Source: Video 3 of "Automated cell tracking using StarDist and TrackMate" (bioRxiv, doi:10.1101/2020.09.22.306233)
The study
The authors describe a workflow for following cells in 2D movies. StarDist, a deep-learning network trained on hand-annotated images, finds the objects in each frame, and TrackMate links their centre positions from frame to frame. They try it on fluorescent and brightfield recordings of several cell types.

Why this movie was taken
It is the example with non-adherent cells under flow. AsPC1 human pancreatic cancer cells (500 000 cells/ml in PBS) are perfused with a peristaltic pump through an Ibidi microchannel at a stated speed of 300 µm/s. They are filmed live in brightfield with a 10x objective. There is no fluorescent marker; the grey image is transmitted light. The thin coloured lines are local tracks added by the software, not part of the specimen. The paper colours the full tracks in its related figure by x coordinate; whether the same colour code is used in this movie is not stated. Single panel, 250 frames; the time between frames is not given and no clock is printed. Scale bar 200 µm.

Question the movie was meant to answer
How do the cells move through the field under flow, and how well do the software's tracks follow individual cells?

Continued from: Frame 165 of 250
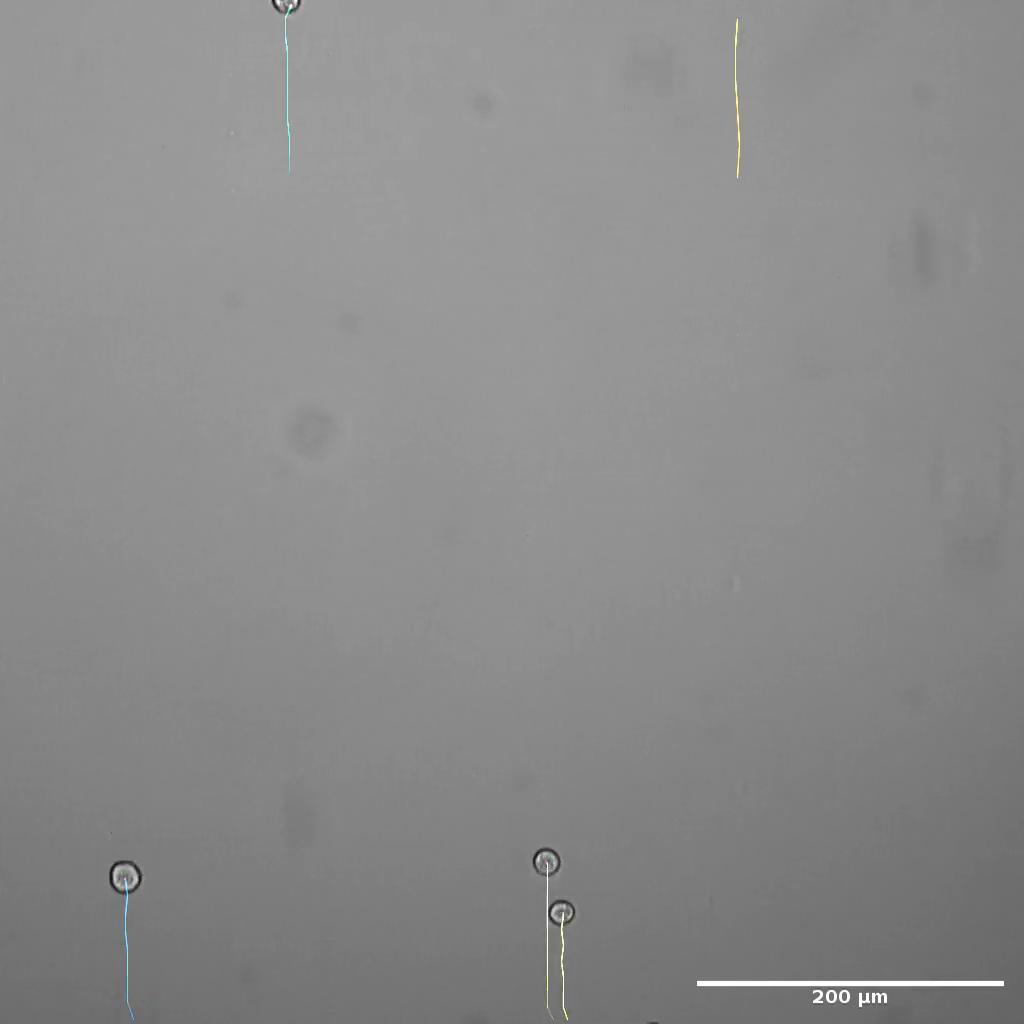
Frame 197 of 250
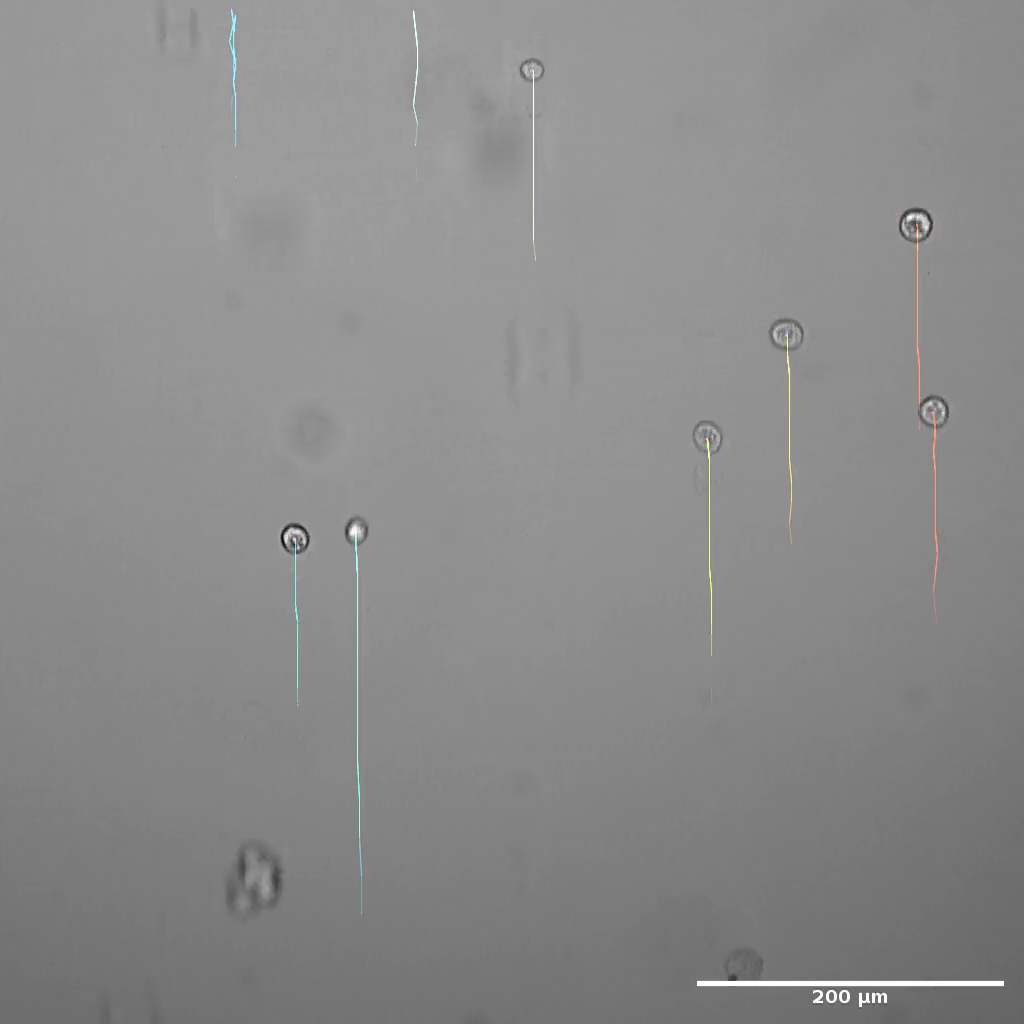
Shear keeps rolling the cells, and one makes it plain. A pale, grainy cell carries a dark speck that stays on one flank but swings between upstream and downstream edges, returning about every ten frames, as expected for rotation about an axis across the flow, with the speck near a pole. The cell still covers a steady 20–21 µm per frame, even after a bright cell at about 83 µm overlaps it and races away. Its low contrast suggests a damaged, leaky membrane, with debris or a bleb attached; no viability dye confirms this.

Four newcomers travel at 13–14 µm per frame. A small bright cell at about 25 draws level with a larger one at 11, probably riding higher. A multilobed clump covers about 90 µm per frame without visibly breaking up, so its contacts withstand the flow.

The pale cell fits the waiting track, but that track fragments and ends by mid-field although the cell continues: low contrast can defeat detection even at moderate speed. The clump is also untracked.

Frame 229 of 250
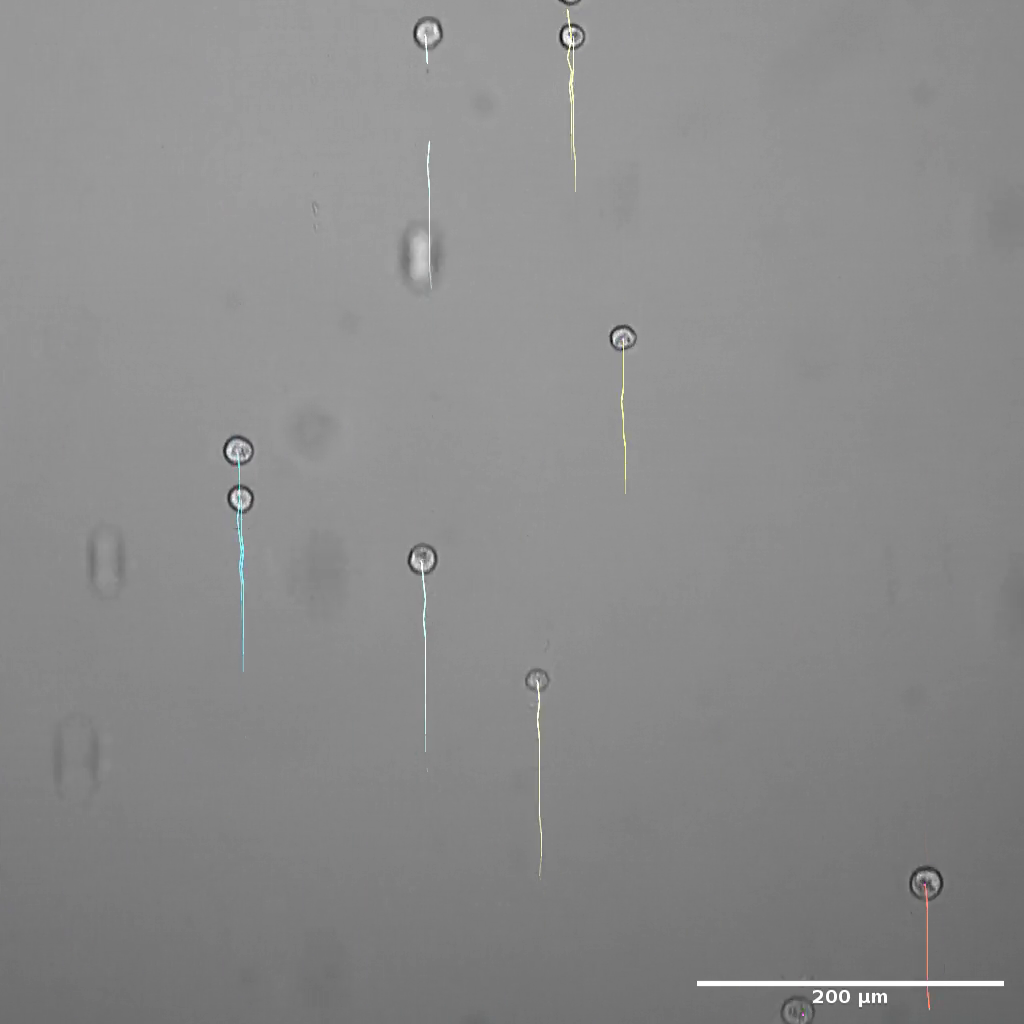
Small differences in speed are shifting the spacing of in-line cells, as expected when cells that cannot swim ride at slightly different heights. A newly entered pair travels at about 10.5–11 µm per frame while its spacing closes from roughly 36 to 31 µm. Most of the closing follows a blurred cell at about 45, which passes some 12 µm beside both members; the rear cell holds 10.7 while the front one dips to about 10.2. The timing suggests that the passing cell disturbed it, though narrowing had begun slightly before. The pair at the right narrows from about 122 to 107 µm before its front cell leaves, the rear cell advancing only 3–4% faster. Attraction or adhesion is not needed, and neither pair touches.

Matched speeds also persist: a small pale cell and a larger one stay about 79 µm apart along the flow at 12.4 µm per frame. The small bright cell seen earlier pulls steadily ahead at 25.

Cells entered on the waiting tracks. One sharp newcomer's future track has a gap of a few frames, so good focus does not guarantee continuous tracking.

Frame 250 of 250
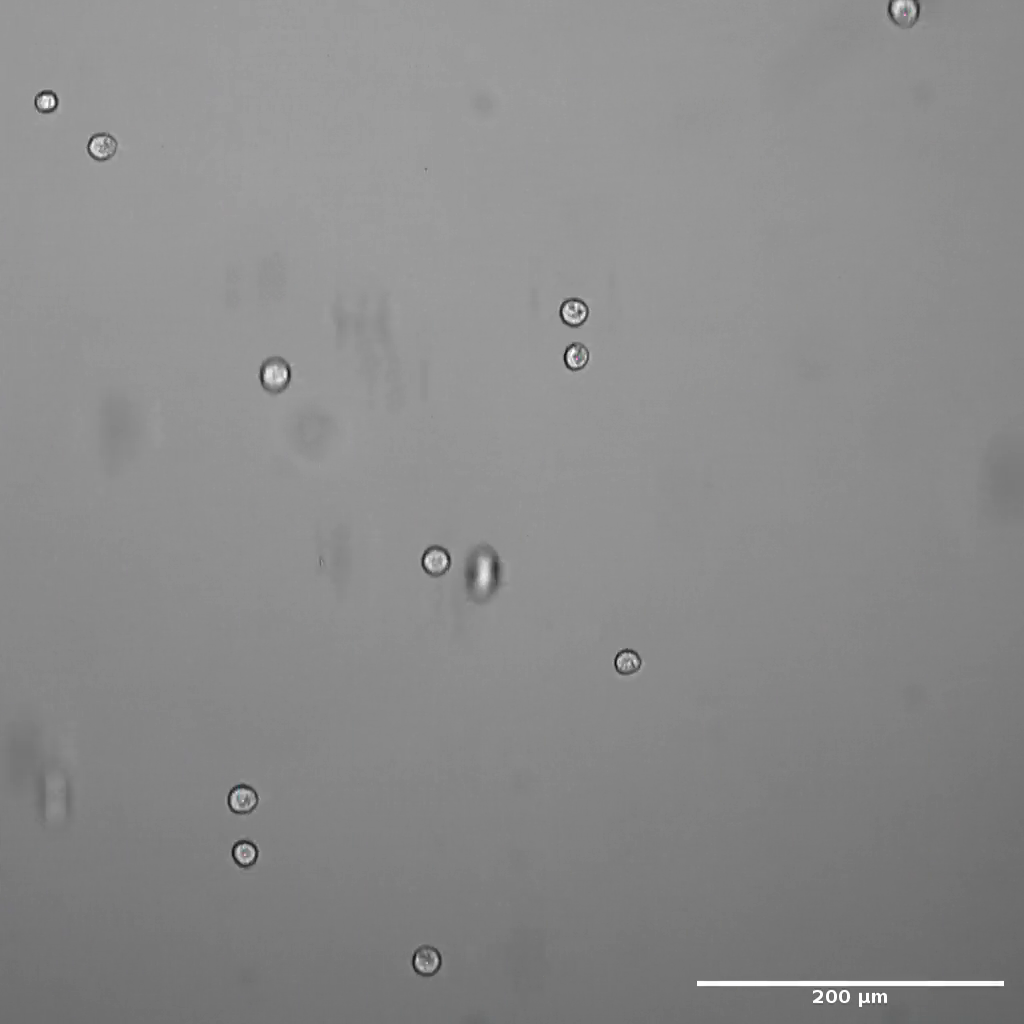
The flow has not brought the in-line pair together: the pair that had closed to 31 µm opens over about a dozen frames to 35 µm and then holds, its front cell moving only about 3% faster meanwhile. The earlier narrowing was therefore transient. The widening starts before blurred cells sweep close by, so they need not be its cause. Rolling of slightly irregular cells near the wall might make their heights and speeds fluctuate; the rear cell turns about once in 11 frames. The other pair holds about 29 µm at 10 µm per frame.

Lasting speed differences remain the likelier route to contact. A cell at about 16 µm per frame gains on one ahead at 12.4, on nearly the same line, cutting their gap from roughly 340 to 260 µm. It keeps its speed as a blurred cell passes at about 72.

A focused newcomer at about 26 µm per frame outlasts its short track, another tracking failure. The other tracks shrink to nothing at the final frame because no future positions remain, confirming that they look ahead.

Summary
Detached AsPC1 cells move as passive bodies: drag carries them along nearly straight, parallel paths and shear rolls them, with no visible crawling. Times are frame numbers because the interval is unknown. From frame 1, round, unspread cells travel in a slow, focused layer, mostly at 10–13 µm per frame and some at 16–30. About 25 focused cells followed closely all roll, once per 10–12 frames in the slow group and 9–10 in the faster. Slow cells advance about twice their circumference-limited distance per turn, faster ones more, which fits slow cells slipping just above a wall and faster ones riding higher, although height was not measured directly. Size predicts speed poorly overall, but within the slow group larger cells tend to be faster. Several faster cells slow down (1–33, 52–88, 101–133), probably settling. Blurred or smeared cells pass at roughly 30 to nearly 200 µm per frame, usually without effect, but close overtakings change neighbours' speeds (33–40, 53–63). Close pairs narrow or widen slightly up to frame 250, but none visibly joins, and no cell visibly sticks.

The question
The movie answers this partly. Cell motion is clear: downstream transport with little sideways drift, strong differences in speed and rolling. Speeds in µm/s, and the stated 300 µm/s, cannot be checked without a frame interval. Tracks draw future paths and follow most sharp, separate cells well; close in-line pairs keep separate tracks at frames 97–101. One identity swap is visible: at frames 33–36 a focused cell's track jumps onto an overtaking blurred cell and back. Tracking also fails for smeared cells (1 and 101), the clump and the pale cell (168–197), sometimes for a doublet's smaller cell (33–42), and occasionally for focused cells (229–250). Without hand-checked paths, error rates remain unknown, and speeds from tracks favour the slow layer.

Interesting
1. Rolling is general: round cells' granules, the lobed cell's outline (75–101), the pale cell's speck (168–197) and a tumbling spindle (1–20) all repeat. Near a wall, rolling repeatedly presents new membrane for adhesion; in flow chambers both translation and rotation of near-wall spheres have been measured and modelled [PMC4968475]. I am confident of the rolling, less so of the heights inferred. Film faster with a known interval, measure height by holography, and repeat on selectin-coated floors, where gripping should shorten distance per turn.

2. Close overtakings leave lasting speed changes: one overtaken cell ends about 15% slower (33–40), and a pair's front cell speeds up by more than a third beside a passing doublet (53–63). Hydrodynamic pushing between layers is likely but unproven, since one cell was already slowing. Compare many passes by lateral distance, with beads at matched sizes.

3. Doublets (33–65) roll about their shared axis, and a multilobed clump (191–198) stays together while in view. In other work, tumour-cell clusters are highly efficient metastatic seeds [PMC12165839]. Joint travel is clear; true adhesion is likely, its molecules unknown. Stain E-cadherin, use viability and DNA dyes to test for sticky debris, then add EDTA, blocking antibody or DNase under stepped shear.

